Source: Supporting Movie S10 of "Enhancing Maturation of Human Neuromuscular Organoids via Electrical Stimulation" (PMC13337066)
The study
The authors grow organoids containing spinal cord neurons and skeletal muscle from human induced pluripotent stem cells, train them with electrical pulses at different ages, and examine their structure and movement.

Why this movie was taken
It belongs to a set of day 60 recordings comparing an untrained control with organoids trained early (days 30-40) or late (days 50-60). This is a Late-stage organoid, trained with 0.5 Hz, 10 V, 10 ms pulses for 30 min every other day. The recording is of spontaneous activity, with no pulses or drug described. The line is probably WTC-11 with GFP-tagged titin, as in the matching figure, but the file does not say. The view is a single grey-scale panel, apparently transmitted light, with no fluorescent marker shown. Recordings were made at an outer edge where neural and muscle regions meet, with the organoid filling about half the frame. Original recordings lasted 10 min, about 0.096 s per frame; this file has no clock and its playback speed is unknown. Scale bar 50 µm.

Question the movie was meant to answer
Does the organoid border move without stimulation, and if so, how far, how often and with what pattern?

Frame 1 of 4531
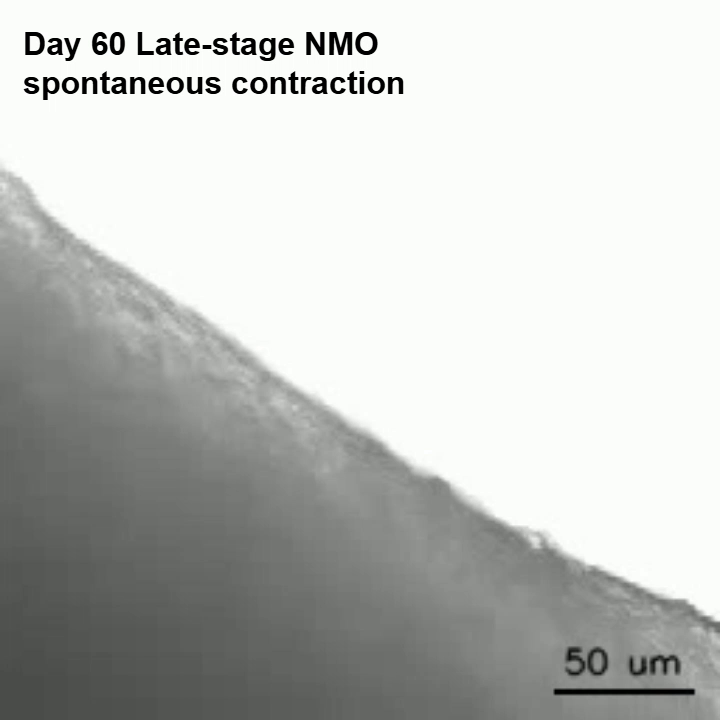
This organoid carries human spinal neurons and skeletal muscle in one self-organised tissue, and the movie asks whether its outer border moves on its own after late electrical training. In skeletal muscle generally, motor neurons release acetylcholine at neuromuscular junctions; the fibre depolarises, calcium leaves the sarcoplasmic reticulum, and sarcomeres shorten while titin helps hold them in register and recoil. Once calcium is pumped back, the fibre relaxes. Without pulses, any twitch must begin inside the tissue, either from spontaneously firing neurons or from immature fibres that depolarise by themselves. With no blocker of acetylcholine receptors described, border movement alone cannot separate these sources. Training may have changed fibre maturity, innervation or coupling between fibres, which would show in how far, how often and how regularly the edge moves.

For now, the organoid presents a continuous, gently curved margin. Its thick interior blocks light, while the thinner rim shows fine streaks running roughly along the edge, probably elongated cells or fibres, though matrix could look similar without a muscle marker. Small surface protrusions, perhaps loosely attached cells, offer landmarks for tracking displacement. A single frame cannot say whether the muscle is resting or contracting, so this margin serves only as the reference position.

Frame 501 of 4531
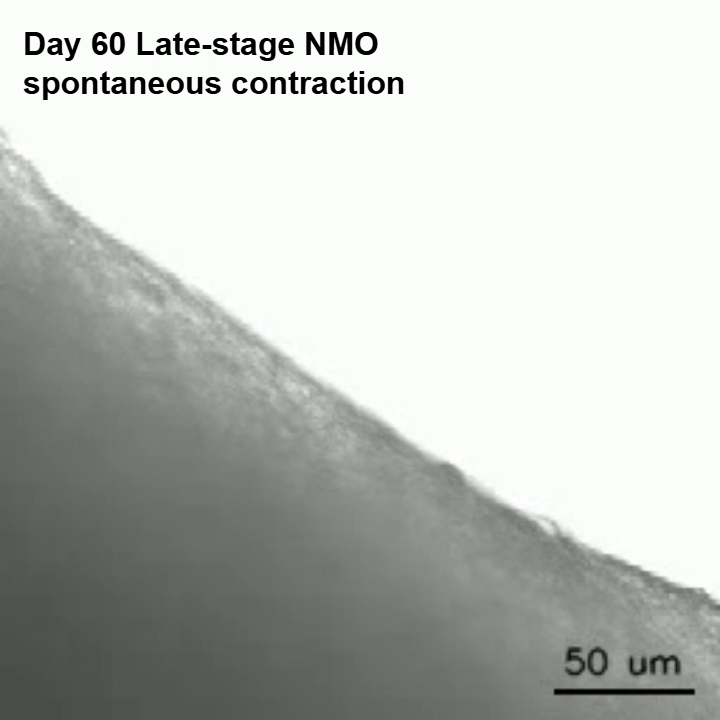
The organoid moves slowly outward as nearly one piece, with no twitch-and-recoil yet evident. The rim, its small bump and the loosely attached protrusion all shift together by roughly 7 µm, mostly perpendicular to the margin and steadily in one direction, while the curve keeps its shape. Skeletal muscle twitches generally finish within a second or so and spring back as calcium is pumped away, and fibres shortening locally would dent or shear the rim relative to its neighbours. Neither is apparent here, so this movement is probably not phasic contraction of the visible fibres.

The more likely causes are passive: the organoid rolling, settling or drifting with the stage. Slow tonic shortening, or relaxation elsewhere in the tissue, could also push this border. Brief contractions between the sampled moments cannot be excluded. Any measure of spontaneous amplitude must therefore be taken against this moving baseline.

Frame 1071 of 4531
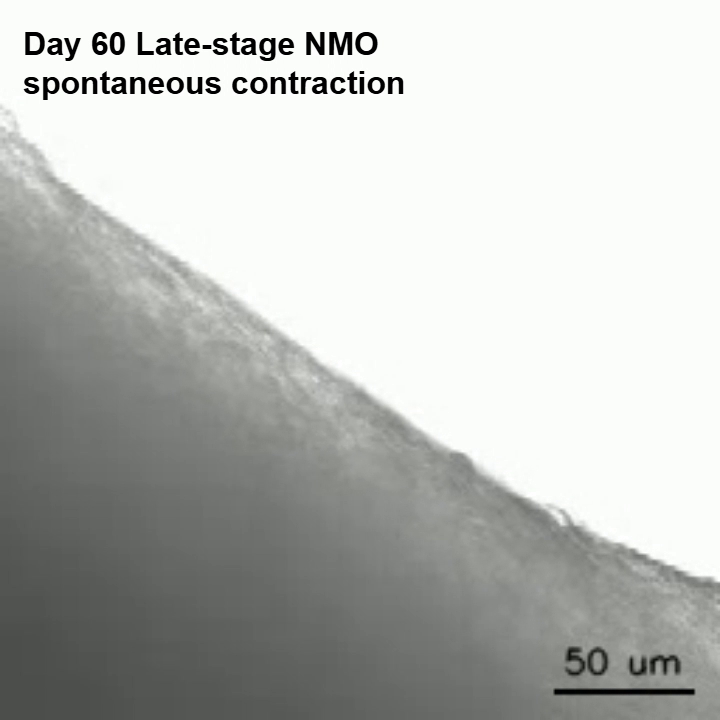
The muscle probably begins to twitch weakly, on top of an organoid that is still creeping outward. At least four times, near frames 569, 841, 1049 and 1065, the whole visible rim is drawn inward and slightly back along its margin by about 0.6-1 µm, then returns within roughly 8-20 frames. The bump, the looped surface strands and the rest of the rim take part together, so the fibres doing the pulling are probably deeper or outside the view and carry this border with them. The dips go inward, whereas shaking of the dish should push both ways. Without a fixed reference in the field, small jolts cannot be fully excluded.

The creep itself slows: the border gains roughly 5 µm, against about 7 µm over the previous, slightly shorter stretch. A slowing, one-way shift that keeps the landmarks' spacing fits tissue settling or rolling toward rest, although slow relaxation of tone deeper in the tissue would look similar. Small, brief twitches like these could come from a few innervated fibres responding to single motor neuron discharges, or from immature fibres that depolarise by themselves.

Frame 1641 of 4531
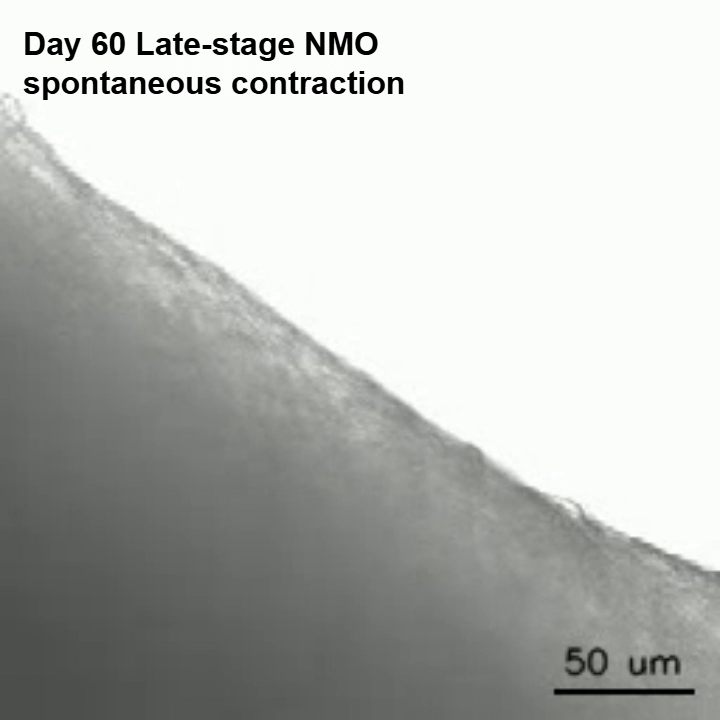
The organoid is still creeping outward as one piece, by roughly 5 µm, and its muscle probably twitches now and then. Near frames 1137, 1313 and 1625 the rim dips inward by about 0.5-0.7 µm, slides slightly back along its margin in at least the last of these, and returns within about 8-16 frames. The small bump and the looped surface strands dip together and keep their spacing, so the visible rim is probably carried by fibres shortening elsewhere rather than bunching itself.

The creep is slightly slower than over the previous, equally long stretch, which still fits settling toward rest. A small slide along the margin is compatible with rolling or stage drift, and slow mechanical change deeper in the tissue, such as relaxing tone or swelling, remains possible.

So the border moves without stimulation in two ways: a slow shift that is probably passive, and rare, weak recoiling dips that look like twitches. Their long, uneven gaps suggest occasional activation rather than pacing, but do not say whether neurons or the fibres themselves start it. Even briefer twitches could still be missed.

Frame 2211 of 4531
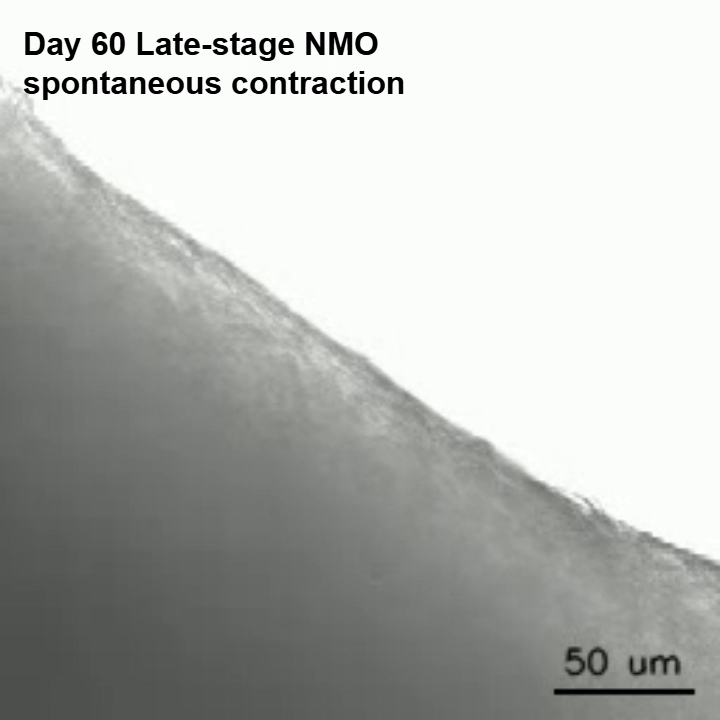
The muscle probably twitches more often and more strongly than before. Near frames 1865, 1929, 1953, 2033, 2049, 2105 and 2169 the rim is pulled inward and back along its margin, then recoils. The largest of these pulls, at 1929, 1953 and 2169, reach about 1.1-1.3 µm. Most are over within 8-16 frames, but the last takes roughly 20 frames to return fully. The bump and the looped surface strands move together in each one, so the force is shared by the whole visible border rather than denting one spot. More fibres joining each twitch, through motor neurons firing together or through coupling between fibres, would enlarge the pull in this way.

Between twitches the organoid is still carried outward, by about 4 µm, and it also slides roughly 2-4 µm along its own margin. The bump looks slightly flatter and the strands lie differently against the surface. Stage drift alone would carry these features unchanged, so slow rolling that turns slightly different tissue into profile is the better explanation, although a focus change could contribute. Whether neurons or fibres trigger the twitches stays open.

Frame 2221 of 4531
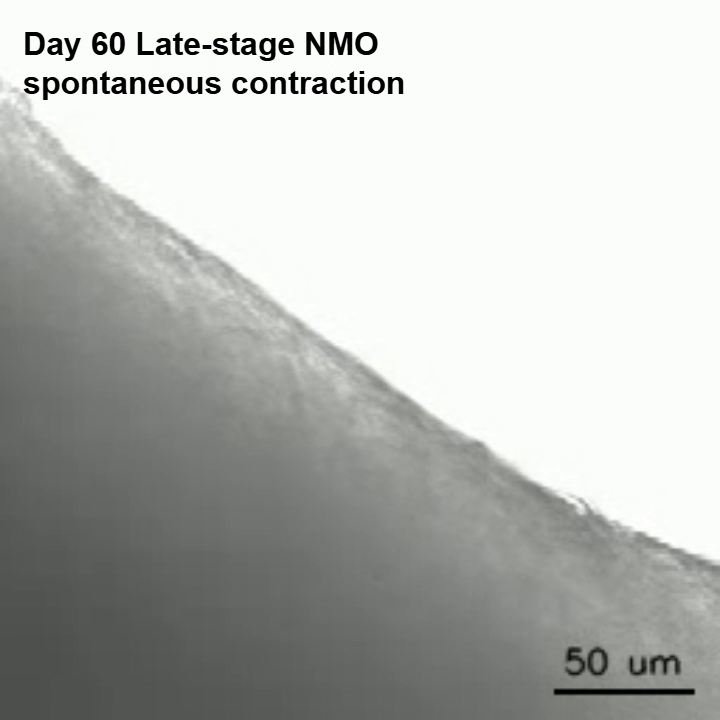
The muscle now probably contracts more strongly than in the preceding small twitches: within ten frames the rim is pulled back along its own margin and inward, against the outward creep. The looped strands and the irregularity beside them shift by roughly 2-3 µm. Almost none of this has happened about six frames in, so the pull is far faster than the earlier creep of about 4 µm over 570 frames.

The whole visible border takes part. The middle of the rim moves by about 2 µm and its far end by about 1.5 µm, all in the same direction, and the irregularity keeps its domed outline. The rim is therefore mostly carried, with a slight gradient along it, and the fibres that shorten probably lie beneath it or outside the view. A knocked dish could also shift the parts together, but the same inward, backward direction as the earlier recoiling twitches makes contraction the better reading.

No recoil has appeared yet, so relaxation of this pull remains to be shown. Whether motor neurons or the fibres themselves started it stays open.

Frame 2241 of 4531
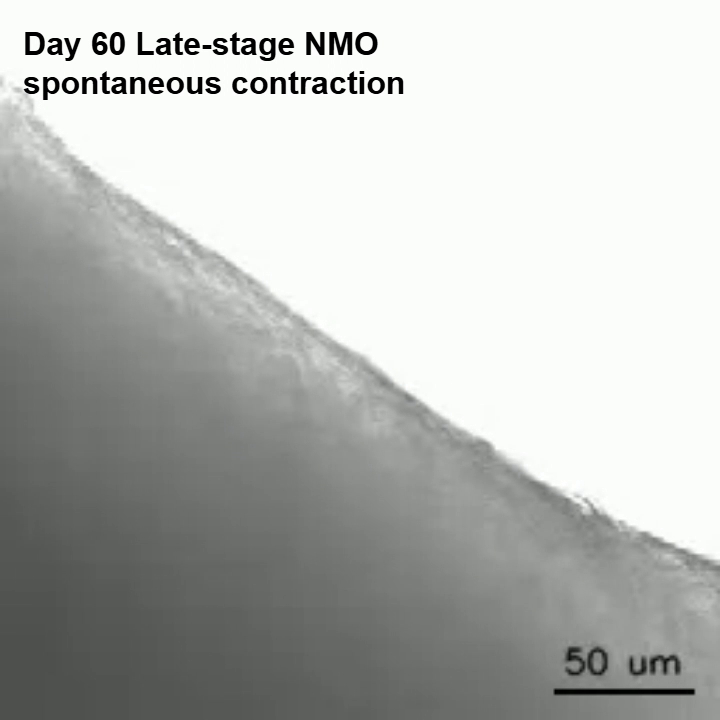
The muscle now probably relaxes, completing the cycle. The shortened tissue first holds for about ten frames with almost no further movement. Within the next seven or so, the looped strands, the irregularity and the rest of the rim spring back outward and along the margin by about 2 µm, recovering most of the earlier pull. The displacement was therefore largely reversible along the whole visible border, which strengthens the case for contraction over a slip or permanent shift.

The plateau suggests that force was sustained rather than released at once. Repeated motor neuron firing could fuse twitches into a brief tetanus, but slow calcium clearance in immature fibres could also prolong force. As calcium is pumped back into the sarcoplasmic reticulum and cross-bridges detach, stretched matrix and neighbouring tissue would pull the rim back, perhaps with titin helping to restore sarcomere length. Without known playback timing or a receptor blocker, neither the duration nor the neural origin can be settled.

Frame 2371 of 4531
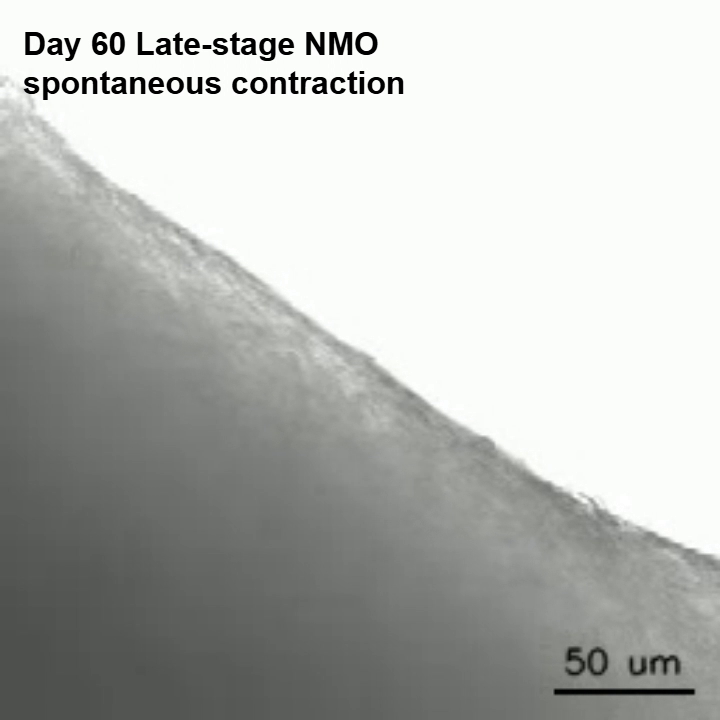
The muscle stays relaxed after its contraction, and no second pull is evident, not even one of the small twitches seen earlier. The looped strands and the irregularity beside them hold their spacing and move outward and along the margin together by only about 1-2 µm, so the organoid has returned to its slow passive creep. The rim has not slid back toward its contracted position, which supports the earlier recoil as true relaxation. The tissue beneath the strands looks grainier than at the moment of recoil, but that comes with the video's compression and says nothing about fibres.

A sustained or closely repeated series of similar contractions would probably have shown, but a brief twitch could be missed. So far, activity looks irregular rather than rhythmic: weak twitches at uneven intervals, one somewhat larger contraction that held, and now a pause. Intermittent motor neuron bursts could produce this, as could occasional self-depolarisation of the fibres.

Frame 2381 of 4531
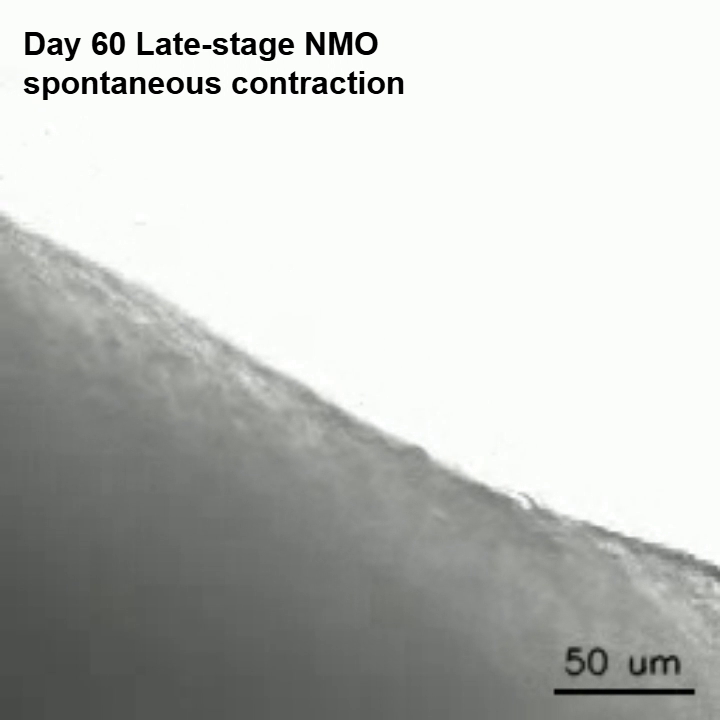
The muscle probably contracts again, about 160 frames after the previous contraction began and much more strongly. The looped strands and the irregularity beside them are hauled about 23-24 µm along the margin and inward, against 2-3 µm before, and the border tilts by several degrees.

The pull is graded along the rim: the far end beyond the irregularity travels about 32 µm and the middle about 29 µm, while the border past the strands moves least. Yet all these parts appear to start together. At the first sign of movement each has covered about the same small share of its final distance, roughly 11-14%, so no visible part clearly leads. A stage jolt would shift all parts equally, whereas this border swings as if pivoting about a point near the strands' side. Force probably arises toward the far end or deeper inside and drags this region along. The strands and irregularity stay almost the same distance apart, so the rim between them is mostly carried rather than shortening itself.

More fibres contracting together, through synchronous motor neuron firing or mechanical or electrical coupling, could explain the larger amplitude. An organoid slipping or turning abruptly could look similar, and a return stroke would help distinguish these.

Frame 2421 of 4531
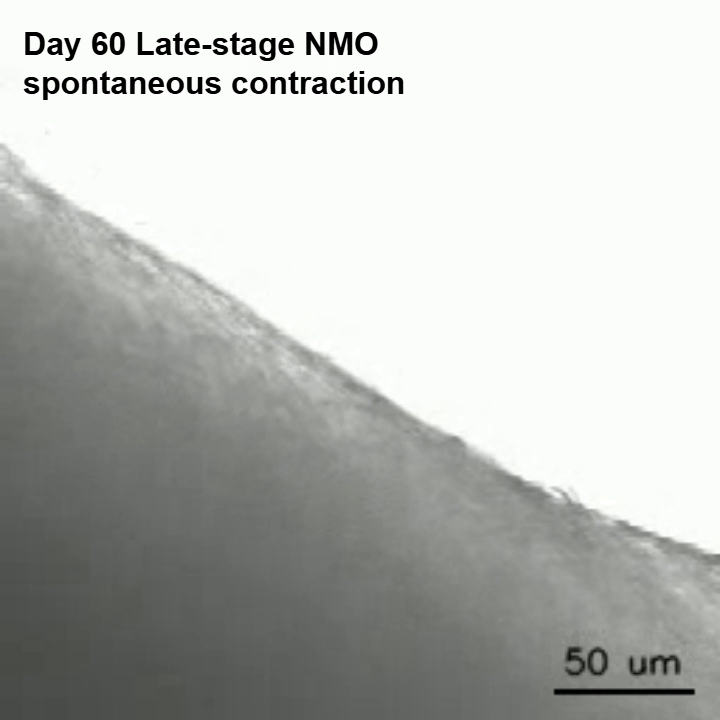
The muscle now probably relaxes, but far more slowly than it shortened. The irregularity and looped strands travel back along the margin and outward by about 13-15 µm over 40 frames, recovering roughly 55-60% of a pull that took about seven. The return is already under way within 13 frames and is nearly all one-way, but it comes in uneven steps, with quick advances between near-pauses. The far end of the border, which was pulled furthest, rises by about 20-25 µm, and the tilt reverses. This recovery makes contraction more likely than a permanent slip, although a displaced organoid rolling back could add to it.

A fast pull with a slow release is what muscle would be expected to show: calcium floods the fibres quickly, but pumping it back and detaching cross-bridges takes longer. The viscous matrix and fibres relaxing at different times probably stretch it further. The unevenness could come from fibre groups letting go one after another or from weak renewed pulls, though uneven frame timing in the file could mimic it. The earlier, smaller event held and then sprang back within about seven frames, so relaxation varies between contractions. Recovery is still incomplete, and whether motor neurons triggered the event remains open.

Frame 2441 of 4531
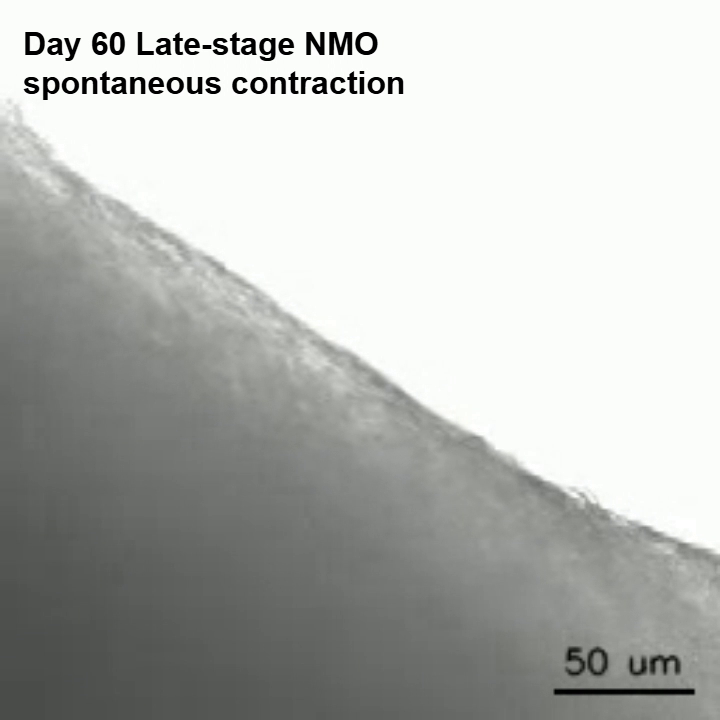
The muscle continues to relax: the irregularity and looped strands travel another 6-8 µm back along the margin and outward, bringing recovery of the pull to about 85%. The return is not a smooth decay. After a slow start the rim makes one more quick advance of 4-5 µm, then slows again toward the end. Stretched matrix and neighbouring tissue unloading through a viscous surround would drive the overall return as the last cross-bridges detach. The step suggests that some fibres let go later than others, although uneven frame timing could contribute. No renewed inward pull interrupts it.

The far end of the border rises more than the strands do, while the irregularity and strands keep nearly the same spacing. The visible rim is therefore probably swinging back as a unit, passively, with the force released toward the far end or deeper inside. That substantial return weakens the idea of an abrupt, permanent slip, although rolling could still contribute. The movement does not show whether motor neurons or the fibres themselves triggered the contraction.

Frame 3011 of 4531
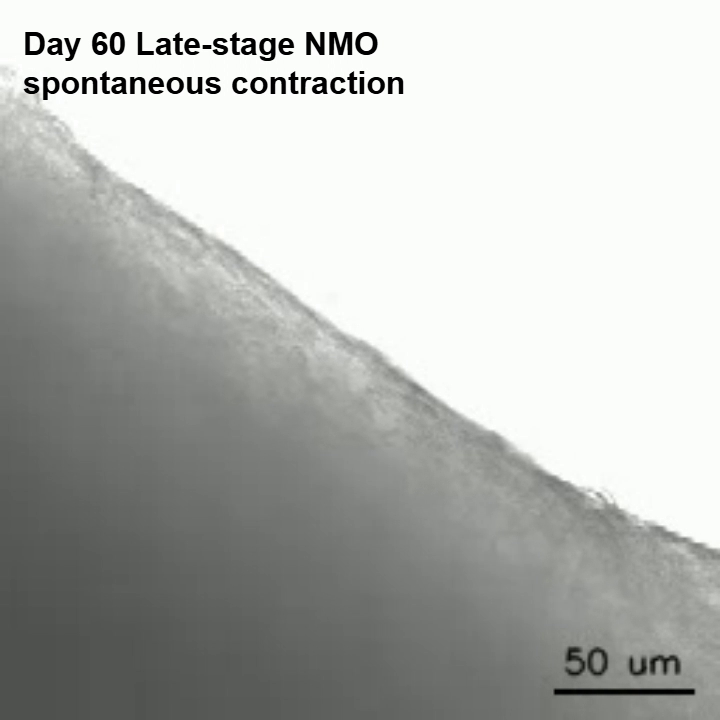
The muscle finishes relaxing and then probably resumes occasional weak twitches. The looped strands and the irregularity travel about 6 µm further along the margin and outward, keeping their spacing, while the far end of the border rises by about 10 µm. About half or more of the far end's rise, but only about a third of the strands' shift, comes in the first 95 frames, so a relaxation tail gives way to slow creep. Together they carry the rim about 4 µm past its position before the pull. Full recoil should stop near the start, so the excess is probably slow rolling or drift.

No new large pull is evident. Several times, clearest near frames 2609, 2777, 2937 and 2969, the whole rim dips inward and back along its margin by about 0.5-0.8 µm and recovers within roughly 8-16 frames. These match the weak twitches seen before the large contraction, though they are somewhat smaller than the strongest of those. The muscle has therefore not fallen silent. Small groups of fibres probably keep firing while the recruitment that produced the big pull does not recur. Scattered motor neuron discharges could produce that, but so could fibre-autonomous activity.

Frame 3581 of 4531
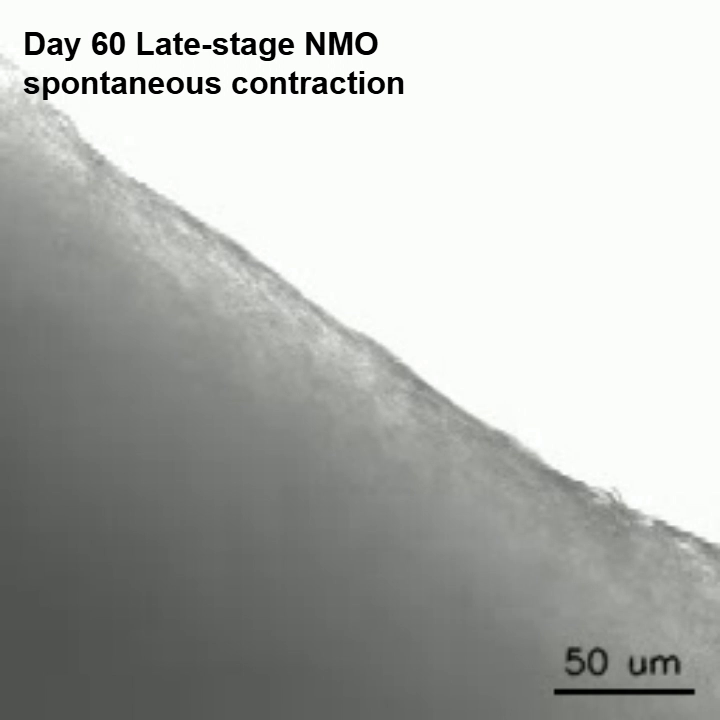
The muscle shows no large contraction, but weak twitches probably continue while the organoid creeps. Near frames 3073, 3249 and 3321, and less clearly near 3177, the rim dips inward and back along its margin by about 0.5-0.7 µm and recovers. After 3321 none is evident for the rest of the interval. Between these dips the looped strands and the irregularity beside them are carried together by about 3 µm along the margin and 2 µm outward. The irregularity looks slightly smoother, while a hump further up the rim stands out more. Slow rolling probably still turns different tissue into profile, though a focus change could contribute.

The continued slide long after the large pull supports my view that the earlier overshoot was mainly this drift rather than unfinished muscle relaxation.

No large pull has followed for more than 1,100 frames, yet the small twitches show that some fibres remain excitable and are still being activated. What is missing is probably the wide recruitment, not all activity. Motor neurons firing singly rather than in a shared burst could leave this pattern, as could a few fibres that self-depolarise without spreading it to neighbours.

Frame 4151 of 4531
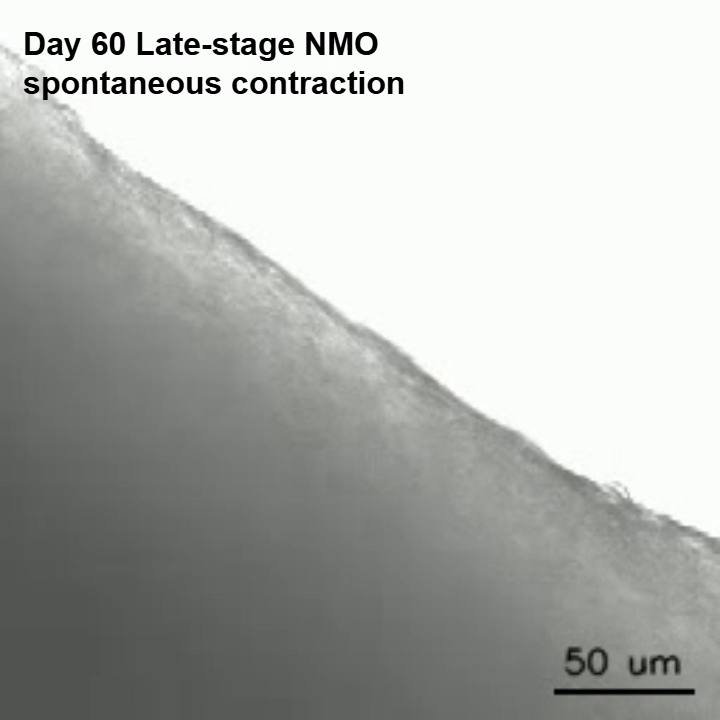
The muscle stays mostly quiet, with only a few weak twitches, and the organoid is still being carried slowly along. Near frames 3697, 3857 and 4137 the whole rim dips inward and back along its margin by about 0.6-0.7 µm and recovers within about eight frames. The first of these follows roughly 370 frames with no clear dip, the longest pause since the large contraction. Otherwise the looped strands, the irregularity beside them and the far end of the border shift together by roughly 3-4 µm, with their spacing nearly unchanged, so the visible rim is not shortening. The fine streaks sharpen and blur with the video's compression and do not report force.

No large pull has appeared for nearly 1,700 frames, so the big contraction looks increasingly like an isolated event among sparse, weak twitches. Their uneven gaps argue against steady pacing by either motor neurons or fibres, but fit occasional discharges from either. Neurons may often fire too weakly, or too few together, to recruit enough fibres to move the border far.

